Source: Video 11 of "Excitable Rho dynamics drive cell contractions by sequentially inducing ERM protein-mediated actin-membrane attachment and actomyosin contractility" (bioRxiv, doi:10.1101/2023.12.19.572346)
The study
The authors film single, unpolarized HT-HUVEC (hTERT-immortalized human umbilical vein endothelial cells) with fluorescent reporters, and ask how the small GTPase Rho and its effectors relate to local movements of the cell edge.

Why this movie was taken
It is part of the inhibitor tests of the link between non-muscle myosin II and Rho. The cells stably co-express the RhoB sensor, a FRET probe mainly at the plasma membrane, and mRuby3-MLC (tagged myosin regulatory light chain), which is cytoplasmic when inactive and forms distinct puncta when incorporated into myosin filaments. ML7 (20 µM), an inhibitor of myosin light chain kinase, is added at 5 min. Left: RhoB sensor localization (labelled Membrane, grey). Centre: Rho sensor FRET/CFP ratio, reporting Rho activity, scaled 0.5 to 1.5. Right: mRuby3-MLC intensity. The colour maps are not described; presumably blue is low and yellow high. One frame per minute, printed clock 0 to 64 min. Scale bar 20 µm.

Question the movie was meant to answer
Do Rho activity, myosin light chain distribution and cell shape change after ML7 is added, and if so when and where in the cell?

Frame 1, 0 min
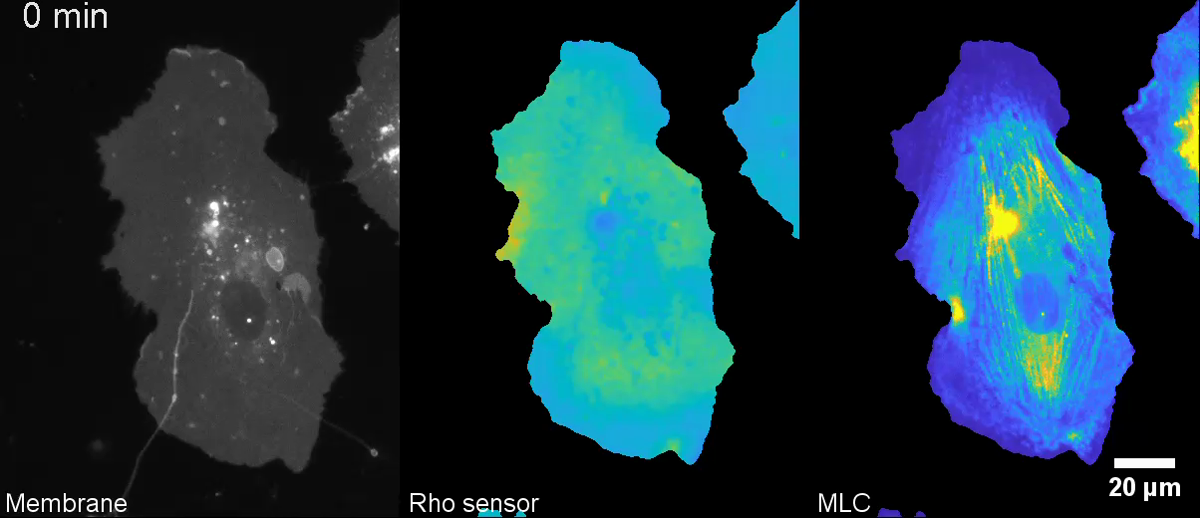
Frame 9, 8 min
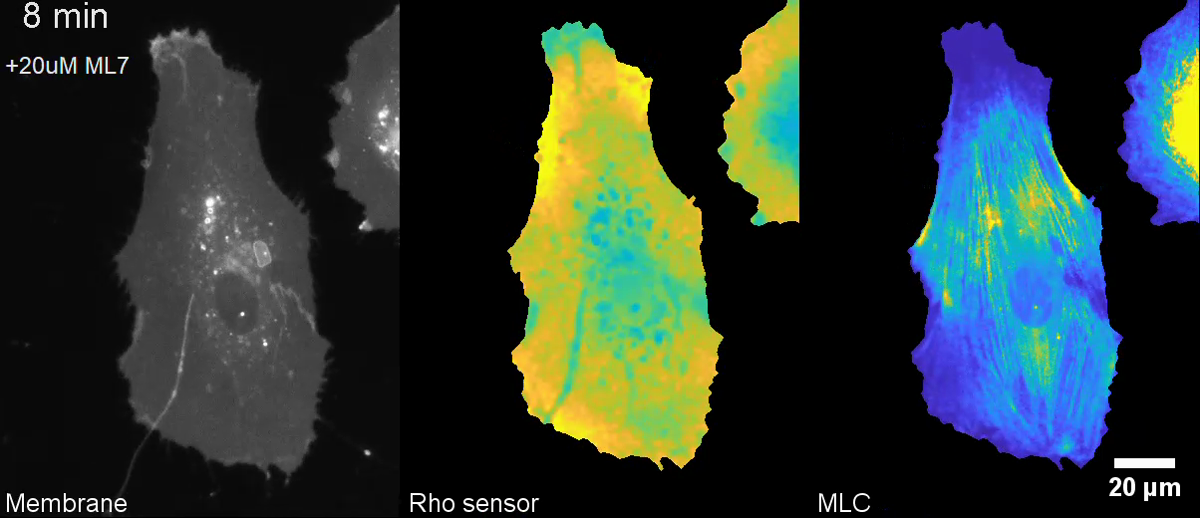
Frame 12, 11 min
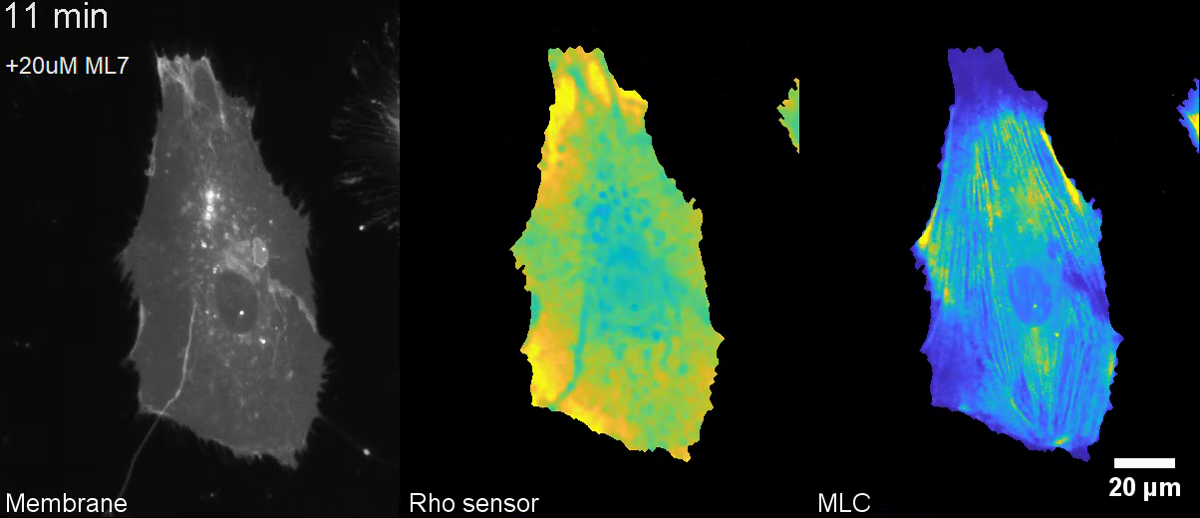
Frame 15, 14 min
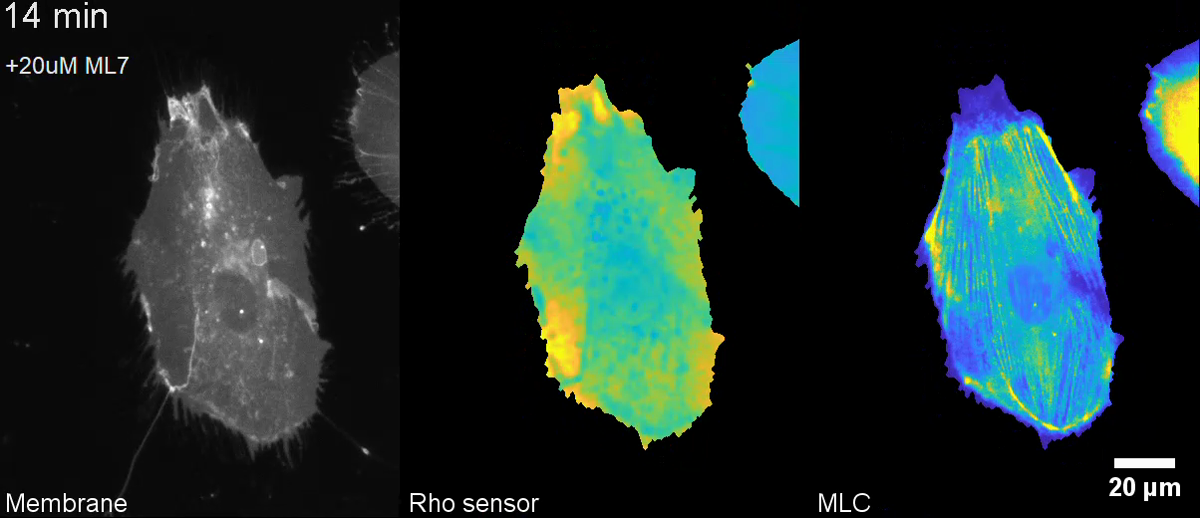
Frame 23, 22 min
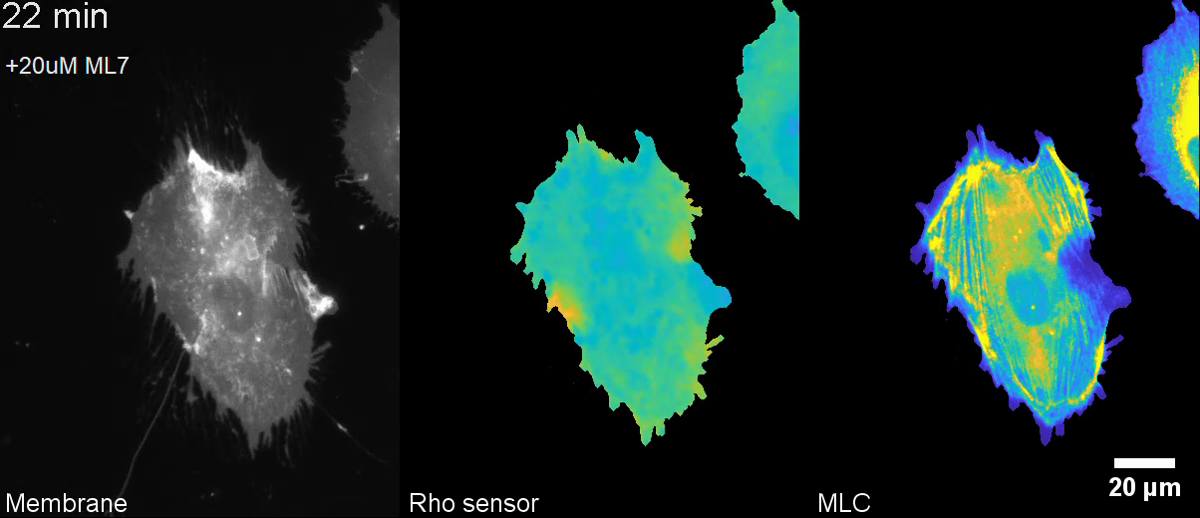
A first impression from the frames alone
A local myosin-poor gap marks the future protrusion site more than 10 min in advance. Seen: a patch beside the nucleus with unusually weak mRuby3-MLC is clear by 5-7 min, while that edge is still nearly straight. It persists through 16 min. A rounded bulge then appears at the same stretch of edge by about 20 min, and stress fibres end sharply at the gap border by 22 min. Inference: loss of local cortical or stress-fibre myosin may come first and set where the cell later breaks out. Alternatively the patch may simply be thinner cytoplasm, which the notes did not separate from true filament loss.

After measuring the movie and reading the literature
Myosin-poor gap precedes one bulge, not others
In one drug-treated endothelial cell, a patch of edge beside the nucleus lost its myosin signal about ten minutes before a bulge formed there, but this was one bulge of 29: only one of 29 was myosin-poor three minutes ahead, so the gap is a single case and not a general forecast.

The claim that low myosin marks where the cell will break out was tested and failed: of 29 protrusion events in this movie, one was in the lowest quarter of edge myosin 3 min ahead, and the median rank was the 82nd percentile. What remains is one real event in one cell.

The first reader noticed a myosin-poor window between nucleus and right edge of an ML7-treated endothelial cell, and a bulge that later came out of it. The pixels bear this out. After decoding the colours and removing a stage jump, the myosin light chain index in the window falls from 0.25 at the start to 0.19 just before the drug, 0.14 at 5 min and 0.09 by 15 min, while the edge above rises from 0.40 to 0.48 and below from 0.26 to 0.34. The adjacent edge is still until 18-19 min, then advances about 7 µm in 4 min. Stress fibres end abruptly at the border. This is local, and not bleaching, focus or drift.

Three details weaken it. The gap was already present and deepening before ML7. The bulge is greatest 5 µm below the gap core, where myosin became low only 5-9 min ahead. A bright membrane ridge bounds the gap and ends where the bulge emerges, at a place where a membrane body sat in the first minutes.

The test does flag the reported bulge at onset (9th percentile). The large left protrusion at 28 min grew from a fibre-rich edge, and the most myosin-poor early edges retracted. The untreated cell gives 1 of 24 events in the lowest quarter and the Y27632 cell 0 of 9, 3 min ahead. Against my negative, late low-myosin windows in the ML7 movie did protrude more often after 8-17 min (36-70% against 28-45%), though most retracted first, as a cycling edge would. A test limited to gaps flanked by stress fibres was not run.

Seen: local signal loss, then a bulge, once. Untested: whether filaments were lost or the cell became thin there, and whether the gap, the ridge or neither caused the protrusion. No volume marker, second ML7 cell or local perturbation exists in these files.

The source paper reports low edge myosin during protrusions and persistent stress fibres under ML7; I found no discussion of this event, and Fig. 4e shows another region. Papers opened gave no matching timing result. I judge this a single event of low interest, without demonstrated predictive or causal value.

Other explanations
These are not exclusive, so the numbers do not sum to one.
1. Thin cytoplasm rather than filament loss: untested. The membrane sensor is not lower in the gap (77 against 74 above at frame 10), but a membrane probe does not report thickness, and cytosolic MLC in widefield does scale with it. Gap MLC equals that of a lower-left sheet (0.09-0.11) and lies below the nucleus. Against thinness alone: fibres visibly stop at the border. As a contributor, about 50%.
2. The membrane ridge or body is the landmark, not myosin: the ridge ends at the bulge, the MLC core is 5 µm away, and the membrane body predates both. About 30%. Against: 1 of 2 such ridges; the lower-left one gave no protrusion before that edge retracted (a protrusion re-covered part of that side only later, from 28 min, out of a fibre-rich edge).
3. Coincidence: a cell with 29 protrusions, one of which falls on a gap. About 25%.
4. Drug-addition or stage-jump artefact: under 5%; registered, and flanks change the other way.
5. Myosin loss sets the site: about 10%. One supporting bulge, no causal test, count against it.

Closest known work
Nearest opened: PMC11378911 (passages), the published version of the source: same cells and probes, low edge MLC during protrusion. What is left as new: one event in which the low-MLC patch is there about 10 min before the edge moves.
PMC4320108 (opened, passages): HUVEC local lamellipodia; blebbistatin nearly abolishes them with stress fibres intact, so myosin inhibition need not favour protrusion there; no local MLC timing seen in the passages.
PMC2797395 (opened, passages): myosin IIA opposes and IIB drives lamellipodial extension; isoform level, not a local time-lapse predictor.
PMC11217342 and PMC5490010 (abstracts only): local contractility and focal adhesions; actomyosin cable around transcellular tunnels. Related mechanics, different event.
From memory only, not found by the searches aimed at it and so not tested: endothelial branching through local depletion of cortical myosin II in 3D, which would be the nearest precedent.

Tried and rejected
Rejected: stage jump or drug-frame artefact; bleaching (flanks rise); missing membrane in the gap (membrane signal not low).
Prediction by low edge MLC in ML7: at frames 6-20 rank correlation of MLC with later edge advance was positive (rho 0.62, 0.55, 0.31, 0.12 with increasing lag), and none of the lowest 10% advanced >2 µm in the intervals tested.
Measurements against my negative: at later frames, lowest-10% windows protruded 8-17 min later in 36-70% against 28-45% of all windows, and correlation at the longest lag turned slightly negative (-0.14, -0.25). Those windows mostly retract first (63-66%), so ordinary protrusion-retraction cycling is the likely reason (inferred), but the negative is not absolute.
Limits: the event test ranks MLC by 6.5 µm edge windows, not by gaps flanked by fibres; MLC display saturates over the cell body late; the cell halves in area, so past positions map to the nearest outline and many events drop out (12 of 29 remain at 10 min); events in one cell are not independent; Video 12 used an approximate colour decode with 9 events, and its 10-min and window results were cut off in the printout.

